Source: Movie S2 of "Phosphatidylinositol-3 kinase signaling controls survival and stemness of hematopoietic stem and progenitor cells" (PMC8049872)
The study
The authors film hematopoietic stem and progenitor cells (HSPCs) arising from the ventral wall of the dorsal aorta in living, anaesthetised zebrafish embryos, a process called endothelial to hematopoietic transition (EHT). They test the roles of Pten, which counteracts PI3K, and of PI3K itself.

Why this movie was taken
According to its legend, it shows a ptena-/- ptenb-/- mutant embryo (no functional Pten) given the PI3K inhibitor LY294002 (5 µM) from 32 hpf; the alternative is a wild-type embryo given the same drug. tg(kdrl:eGFP) marks endothelial cells and emerging HSPCs, shown in grey. Single panel, maximum projections of confocal stacks (2 µm steps) in a 3D box, anterior left. Coloured spheres mark tracked HSPCs (the legend does not explain sphere colours); track lines are coloured by time, purple early to red late. Filmed within 35-48 hpf; the printed clock runs 0 to about 8 h 15 min. Scale bar 40 µm.

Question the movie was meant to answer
What happens over time to the tracked cells at the aortic floor when PI3K is inhibited?

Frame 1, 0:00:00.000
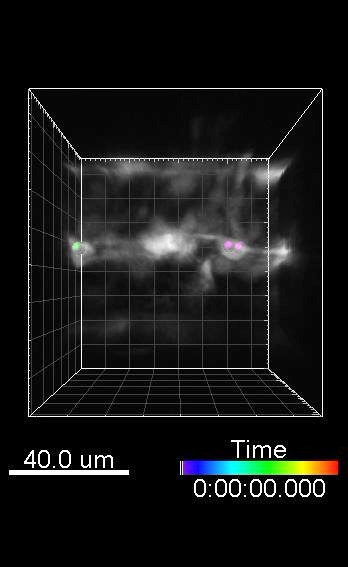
Endothelial cells line the dorsal aorta, here seen between a thin roof and a thicker, kdrl:eGFP-bright floor, with the lumen between them. Normally some floor cells are hemogenic: under a Runx1-dependent programme they contract, round up, bend out of the wall into the subaortic space and release their neighbours, which reseal the floor. The freed HSPCs then enter the underlying vein and travel to the caudal hematopoietic tissue.

PI3K makes the membrane lipid PIP3, which drives Akt signalling, survival and cytoskeletal remodelling; Pten removes it. If this is the Pten-less embryo, PIP3 can fall only through reduced synthesis and other phosphatases, so LY294002 asks whether lowering PI3K output changes how cells exit and survive. In a wild-type embryo, it would ask whether EHT needs PI3K at all.

At the start, the tracked cells are still at the floor: one anteriorly and two side by side posteriorly, where a rounded body bulges beneath the thin wall, consistent with early EHT. A large bright mass between them is probably several overlapping floor cells, and a short projection hangs below the floor. The continuous-looking floor suggests an intact vessel, but one frame cannot show whether any cell will complete its exit.

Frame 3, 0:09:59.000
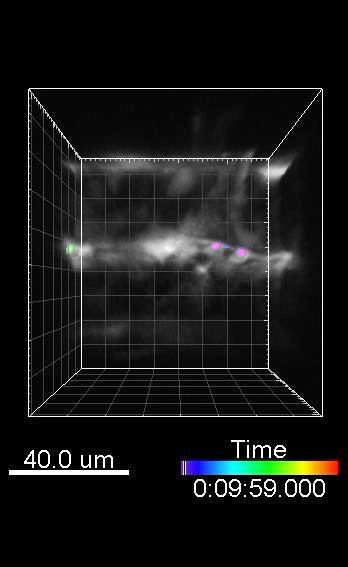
The two posterior HSPCs are moving apart along the aortic floor, not yet leaving it. Their tracked centres go from nearly touching to roughly 8 µm apart in ten minutes. The anterior one makes most of its shift in the first five minutes, while the other stays near its starting place and ends slightly more ventral. The single rounded body beneath the thin wall now reads as two smaller ones, so it may have been a cell finishing division, whose daughters are now spreading apart; two overlapping neighbours sliding past each other would look similar without a nuclear marker. If it was a division, lowered PI3K signalling has not blocked proliferation here.

The wall remains continuous above both cells, suggesting that the endothelium still seals the lumen. The projection below the floor shortens into a compact knob closer to the wall, probably an actomyosin-driven retraction, although it could be tilting in depth. The anterior tracked cell stays at the floor.

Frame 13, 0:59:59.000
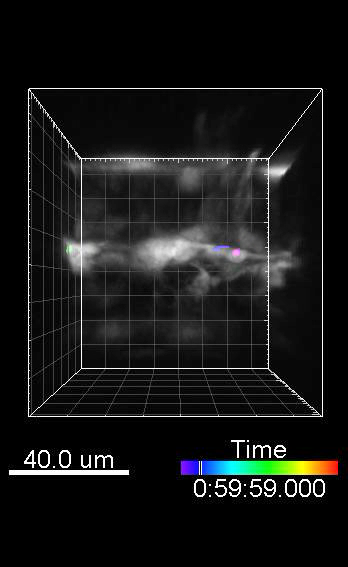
The posterior pair remains at the aortic floor, shuffling along it rather than leaving it. The two cells draw back to about 6 µm apart by 25-35 minutes, then separate again to about 8 µm. The division reading is therefore weaker than I suggested: steady spreading of daughters did not continue, and two neighbours jostling fits as well.

Between 50 and 60 minutes the anterior member of the pair stops being tracked, its path ending slightly anterior, near the large bright mass. No exit or fragmentation is visible, so it may have flattened into the wall, merged visually with that mass, moved in depth or died. Its partner stays rounded beneath the still continuous wall, a shape consistent with stalled or slow EHT.

Below the floor, the compact knob broadens into a ventrally spreading fan, then a hooked process, so its earlier retraction was temporary. This probably reflects active protrusion, suggesting that PI3K inhibition has not abolished cytoskeletal remodelling. The far anterior tracked cell holds its place.

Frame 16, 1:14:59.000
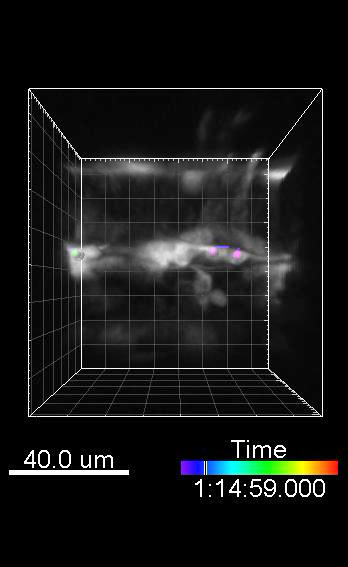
The anterior member of the posterior pair is still at the floor: its tracking resumes by 1:05, so the gap was a tracking lapse, and my suggestions that it had died or flattened away now look wrong. The two cells stay roughly 8-9 µm apart beneath the thin wall, neither exiting nor fragmenting. The far anterior tracked cell also stays at the floor.

Next to them, the large mass resolves into lobes, with a rounded posterior lobe bulging ventrally. This supports its being several cells, one perhaps rounding up as in early EHT, though rotation or overlap in depth could contribute.

The hooked process beneath the floor reshapes fastest: a rounded body about 5-6 µm across appears at its ventral end by 1:05 and persists, while a thin stalk still seems to reach the floor. It may be a large bleb, a fragment of a dying cell, or a separate cell passing alongside. It is untracked, so it is not evidence of HSPC release.

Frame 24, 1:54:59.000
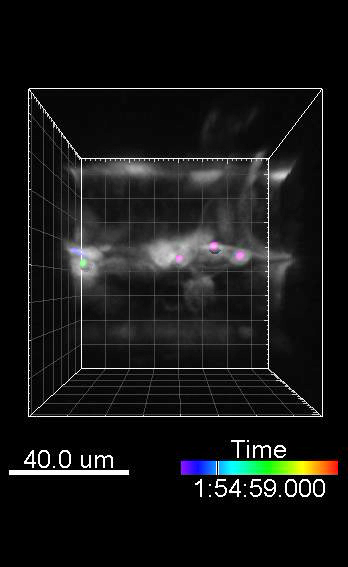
A cell or cell fragment leaves the process beneath the aortic floor, most likely by active migration. The rounded body turns irregular by 1:20, stretches ventrally at 1:30 and is clear of the process at 1:35. It then drifts posteriorly to a faint band, possibly the ventral vein wall. This weakens my bleb reading and favours a motile cell, though a fragment remains possible. Because it was untracked and its origin unseen, it cannot be scored as EHT. The remaining process retracts, then broadens near the floor.

The far anterior tracked HSPC shifts about 4 µm ventrally, mostly between 1:20 and 1:35, and then holds beside a rounded body. That fits bending out of the floor, but it has not detached. A third HSPC is tracked from about 1:50 at the ventral edge of the large mass, consistent with that mass containing several cells.

The posterior pair remains about 9 µm apart at the floor. The more posterior cell stays rounded, with no fragmentation, so it looks viable but slow to exit.

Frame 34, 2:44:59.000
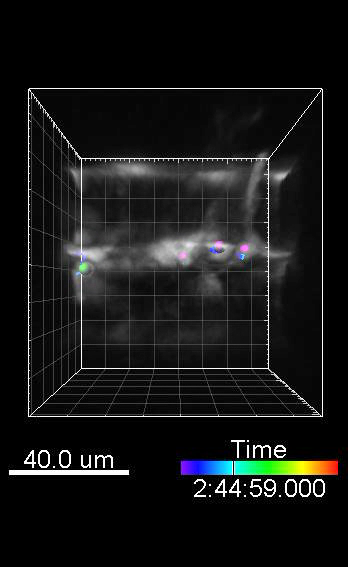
The anterior member of the posterior pair rounds up beneath the aortic wall. At 2:15 it is still a flat, lens-like cell along the floor; from about 2:35 it bulges ventrally, and by 2:45 it forms a cup roughly 6 µm wide, convex toward the subaortic space. In other zebrafish embryos this cup shape marks cells that have begun EHT (PMC6105311), so this cell has probably started to emerge, while its marker shifts only 1-2 µm posteriorly.

The posterior-most HSPC goes the other way: mainly after 2:20 its marker rises about 2-3 µm toward the wall, although its body stays rounded, if dimmer. It may be reintegrating or being pulled by neighbours, so EHT looks reversible or stalled here. Neither cell fragments.

The far anterior HSPC settles 1-2 µm farther beneath the wall, with a brief anterior-ventral excursion at 2:10-2:15 that reverses. The wall above it is now a flatter band, which may mean that neighbours are closing over it, but the two still touch or overlap, so release is not shown. The third tracked HSPC stays with the large mass.

Beneath the floor, the untracked fan withdraws its ventral extensions and rounds into a compact body about 6 µm wide, its stalk now indistinct. The cell that left earlier is no longer visible, so its fate is unknown.

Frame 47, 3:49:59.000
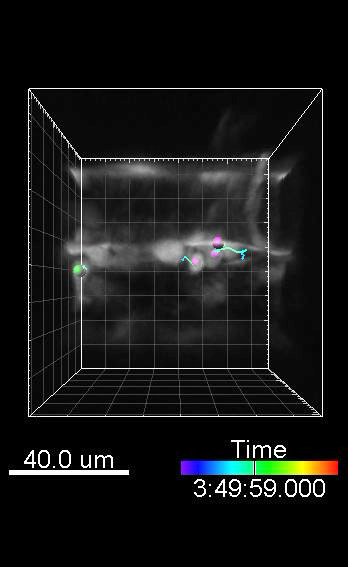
The third tracked HSPC separates from the neighbouring floor cells, the clearest EHT-like step so far. It barely moves until 3:20, then shifts about 3 µm posteriorly and ventrally by 3:30. By 3:50 it hangs beneath the wall as a round body about 5-6 µm wide, with a darkening cleft beside the large mass. Loss of junctions and cortical contraction probably drive this, so lowered PI3K signalling has not blocked rounding here; contact out of focus may remain, so release is unproven.

The posterior-most HSPC travels about 7-9 µm anteriorly along the continuous wall, mostly between 2:55 and 3:20, reaching its partner. My reintegration reading now looks less likely: its rise preceded a lateral move, by crawling or by being pulled by neighbours. One of the pair ends at the wall, the other just below, but their crossing tracks make identity uncertain.

The far anterior HSPC shifts only slightly. The untracked body below the floor dims and spreads ventrally, perhaps flattening or moving in depth. No tracked cell visibly fragments.

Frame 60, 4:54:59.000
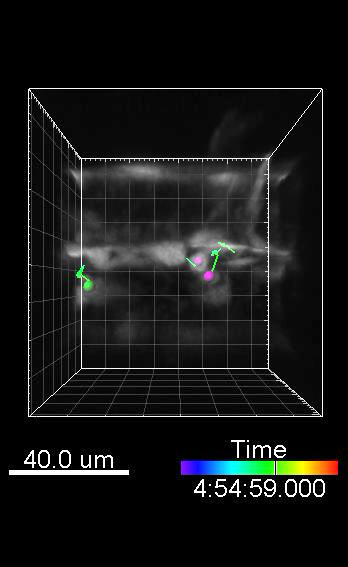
One member of the posterior pair leaves the aortic floor, the strongest EHT-like exit so far. The HSPC just beneath the wall drops about 8 µm ventrally in only ten minutes, between 4:15 and 4:25, after a long stall, then pauses in the subaortic space. In other zebrafish embryos, slow and discontinuous constriction likewise ends in a steep final phase before release (PMC6105311), so the same kind of endpoint seems possible with PI3K inhibited. Its kdrl:eGFP signal dims as it drops, so it may also have moved in depth. The wall above stays continuous, probably because neighbours sealed it.

Its partner moves about 4 µm posteriorly, mostly after 4:30, and hangs beneath the wall as a round body about 6 µm wide by 4:40-4:50. Between 4:50 and 4:55 the whole body vanishes together with its marker, leaving only the thin wall. No bright fragments appear, so sudden release, a move in depth and unseen death all remain possible.

The far anterior HSPC wavers until about 4:40, then its marker moves 4-5 µm ventrally and posteriorly within five minutes, onto a dimmer body. A second, brighter untracked body shows about 7 µm below the HSPC at 4:30-4:40, so more than one cell lies at this anterior edge. The third HSPC is drawn out ventrally at 4:20, then rounds up again, so it may still be tethered.

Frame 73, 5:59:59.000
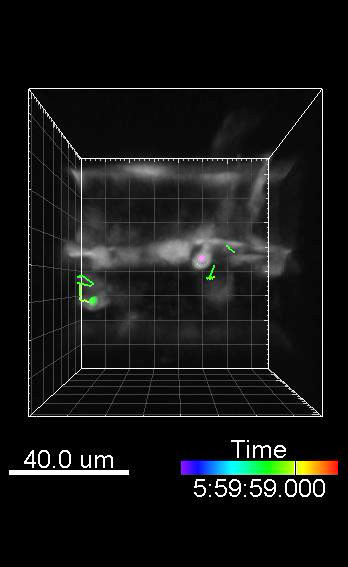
A kdrl:eGFP-positive cell now lies clear of the aortic floor anteriorly, but whether it is the HSPC tracked from the start is uncertain. The tracked HSPC first swings back anteriorly by 5:05, so its earlier move was not a final release. Its marker then jumps about 6 µm ventrally in one five-minute step, between 5:15 and 5:20, to the place where a separate bright body had shown intermittently since 4:30. A faint vertical streak spans the two positions at 5:15, so the cell may have stretched and slid down; otherwise the track passed to a neighbour already outside. From 5:45 the cell extends lobes, and it shifts about 4 µm posteriorly by 6:00, separated from the floor by a dark gap. That fits amoeboid crawling, though flow could also push it.

The third HSPC rounds into a sharply outlined sphere about 6 µm wide. By 6:00 a bright neck links it to the thin wall, resembling the narrow membrane foot that precedes release in other zebrafish embryos (PMC6105311); an overlapping cell could look similar.

The HSPC that left the posterior floor stays as a dim body until 5:25, then disappears with its marker by 5:30 without visible fragments. It may have moved into the vein or out of depth, or died unseen. Its partner has not reappeared.

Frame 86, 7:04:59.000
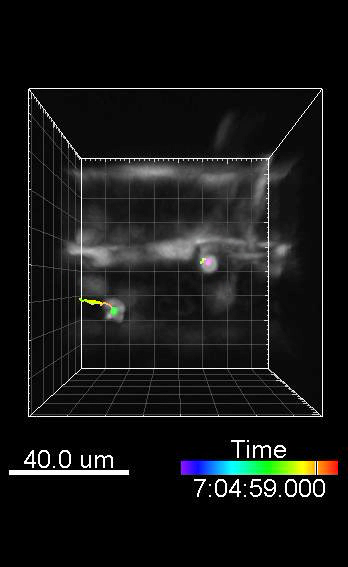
The third HSPC moves farther out as its link to the aortic floor thins. It stays a sphere 6-7 µm wide on a bright neck until about 6:20, after which the neck fades. At 6:45 the cell becomes hourglass-shaped, with a second lobe ventral and posterior to the first; by 6:55 it is round again about 3 µm farther out, trailing a stub. By 7:05 the stub has shrunk to a short spur and the cell has recoiled about 1 µm. Because the upper lobe dwindles rather than rounding into a second cell, this looks like a body slipping past a narrow attachment, not a division. A dark cleft now separates the cell from the large mass, but a faint bridge to the wall stays above background, so release is near rather than shown. The wall stays continuous.

The anterior cell now behaves like a migrating cell. It backs anteriorly about 6 µm between 6:10 and 6:30, reverses by 6:45, and extends a process roughly 10 µm posteriorly at 6:55. By 7:05 its body has advanced that way and become compact and lobed. Protrusion followed by body movement makes passive flow less likely, and suggests that LY294002 at this dose leaves actin-driven motility working. Neither cell visibly fragments; vein entry is not shown, and the posterior pair remains untracked.

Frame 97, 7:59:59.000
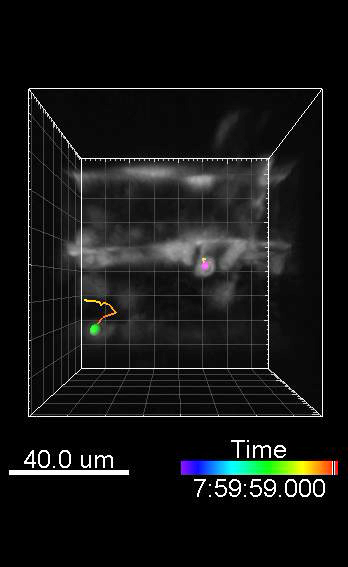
The anterior cell keeps migrating beneath the aorta, but reverses course. It stretches to about 9-10 µm along an anterior-ventral axis at 7:10-7:15, then its body follows, travelling some 8-9 µm by 7:40 before stopping. Elongation before displacement again favours crawling. Its kdrl:eGFP signal drops sharply between 7:30 and 7:45, leaving little around the marker: it may have moved in depth, shrunk or begun dying, so I cannot claim healthy survival or vein entry.

The third HSPC stays spherical and shifts only 1-2 µm ventrally. The bridge to the floor is faintest at 7:25-7:40, then shows again as a thin strand from 7:45, so the cell may still be tethered, although an overlapping strand is possible. Beside it, the large mass pushes out a rounded lobe about 4 µm wide at 7:45-7:55 and withdraws it by 8:00, a brief bulge rather than an exit.

Behind it, an untracked cell moves along the wall: a thickening at 7:25-7:30 travels about 7 µm anteriorly, becomes a rounded body at 7:50, then an oblique, elongated one at 8:00. Such rapid reshaping suggests crawling or early EHT, but its origin is unclear. The floor still looks continuous, so cells are changing position and shape without visible breakdown of the vessel.

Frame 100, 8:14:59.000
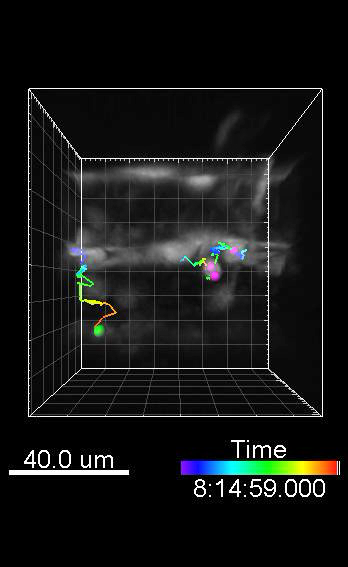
The untracked cell beside the third HSPC shortens from an oblique, elongated shape into a rounded body against the aortic wall by 8:10. Contractile retraction probably explains this, so its earlier shape was transient and not progress through EHT. The third HSPC stays compact and shifts about 2 µm posteriorly; the strand above it persists, leaving release unresolved.

The anterior cell barely moves, and its faint signal leaves its health uncertain. Its full path shows roughly 28 µm of net ventral displacement with pauses and reversals, if one cell was followed throughout; the abrupt step at 5:15-5:20 could be a change of cell. The posterior pair's markers reappear along with all the completed paths at their last recorded positions, so they do not show that those cells returned or survived.

Overall, under PI3K inhibition HSPCs round up, at least one drops out of the floor, and a detached cell migrates, without visible bursting, although both posterior cells are lost from view. If this is the Pten-less embryo, that fits excess PI3K output being what impairs EHT; testing it needs more treated and untreated mutants followed to the end.

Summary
Hemogenic endothelial cells in the aortic floor normally round up, loosen their junctions and bend out as HSPCs while neighbours reseal the wall. Here, under LY294002, kdrl:eGFP-positive cells did this slowly and unevenly. At 0:00 three tracked cells sat at the floor. The posterior pair shuffled along it for hours, one rounding into a cup by 2:45 and the other travelling about 8 µm along the wall by 3:20. One of the two then dropped about 8 µm ventrally between 4:15 and 4:25 and was lost at 5:25-5:30; the other hung under the wall as a round body and vanished between 4:50 and 4:55. A third HSPC, tracked from 1:50, separated from its neighbours by 3:50, became a sphere on an apparent neck by 6:00 and slipped about 3 µm farther out at 6:45-6:55; its release remained unresolved at 8:14. The anterior HSPC bent outward, and its track ended on a migrating cell roughly 28 µm below the start with faint signal, although the track may have changed cells at 5:15-5:20. The floor looked continuous throughout, so exits probably did not breach the vessel.

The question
With PI3K inhibited, tracked cells can leave the aortic floor without visibly fragmenting. One posterior HSPC shows this best (4:15-4:25). The anterior track ends on a detached, motile cell (5:59-7:59), if it followed one cell, and the third rounds up and hangs below the wall, possibly still tethered. Both posterior cells then disappear, so their survival is unknown. The paper's companion movies show what bursting looks like: in the untreated Pten-mutant movie one tracked cell breaks into bright beads at about 12 h while others leave, and in the movie labelled as drug-treated wild type a tracked cell sheds bright fragments from about 4:35. No such fragments appear here, which fits a rescue, but this film stops at 8:15 and would miss a late burst. With four tracks, uncertain genotype and no view of vein entry or colonisation of the caudal hematopoietic tissue, it cannot by itself show that the drug rescued EHT.

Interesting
First, the third HSPC seems to stay linked to the floor by a neck that is bright at 6:00-6:20, thins after 6:45 and is never clearly lost by 8:14. A narrow membrane foot has been seen just before release in other zebrafish embryos, where it was transient (PMC6105311); a slow-to-resolve foot could set the pace of release here. Confidence is moderate, because an overlapping cell could mimic it; membrane and junction reporters at higher depth resolution would test this.

Second, the partner of the cell that dropped went from a clear round body under the wall to nothing in five minutes (4:50-4:55). It could have been released abruptly, moved in depth or died. Confidence is high that the body vanished and low for the cause; faster imaging with a nuclear and a cell-death marker would separate these.

Third, the detached anterior cell elongates before its body moves (6:55, 7:15) and reverses direction, suggesting exploratory crawling with PI3K lowered. Motility may use residual PI3K activity or PI3K-independent actin control. Confidence is moderate for crawling and low for mechanism. Imaging PIP3 and F-actin reporters together across drug doses, with flow tracked, would separate these from passive displacement.

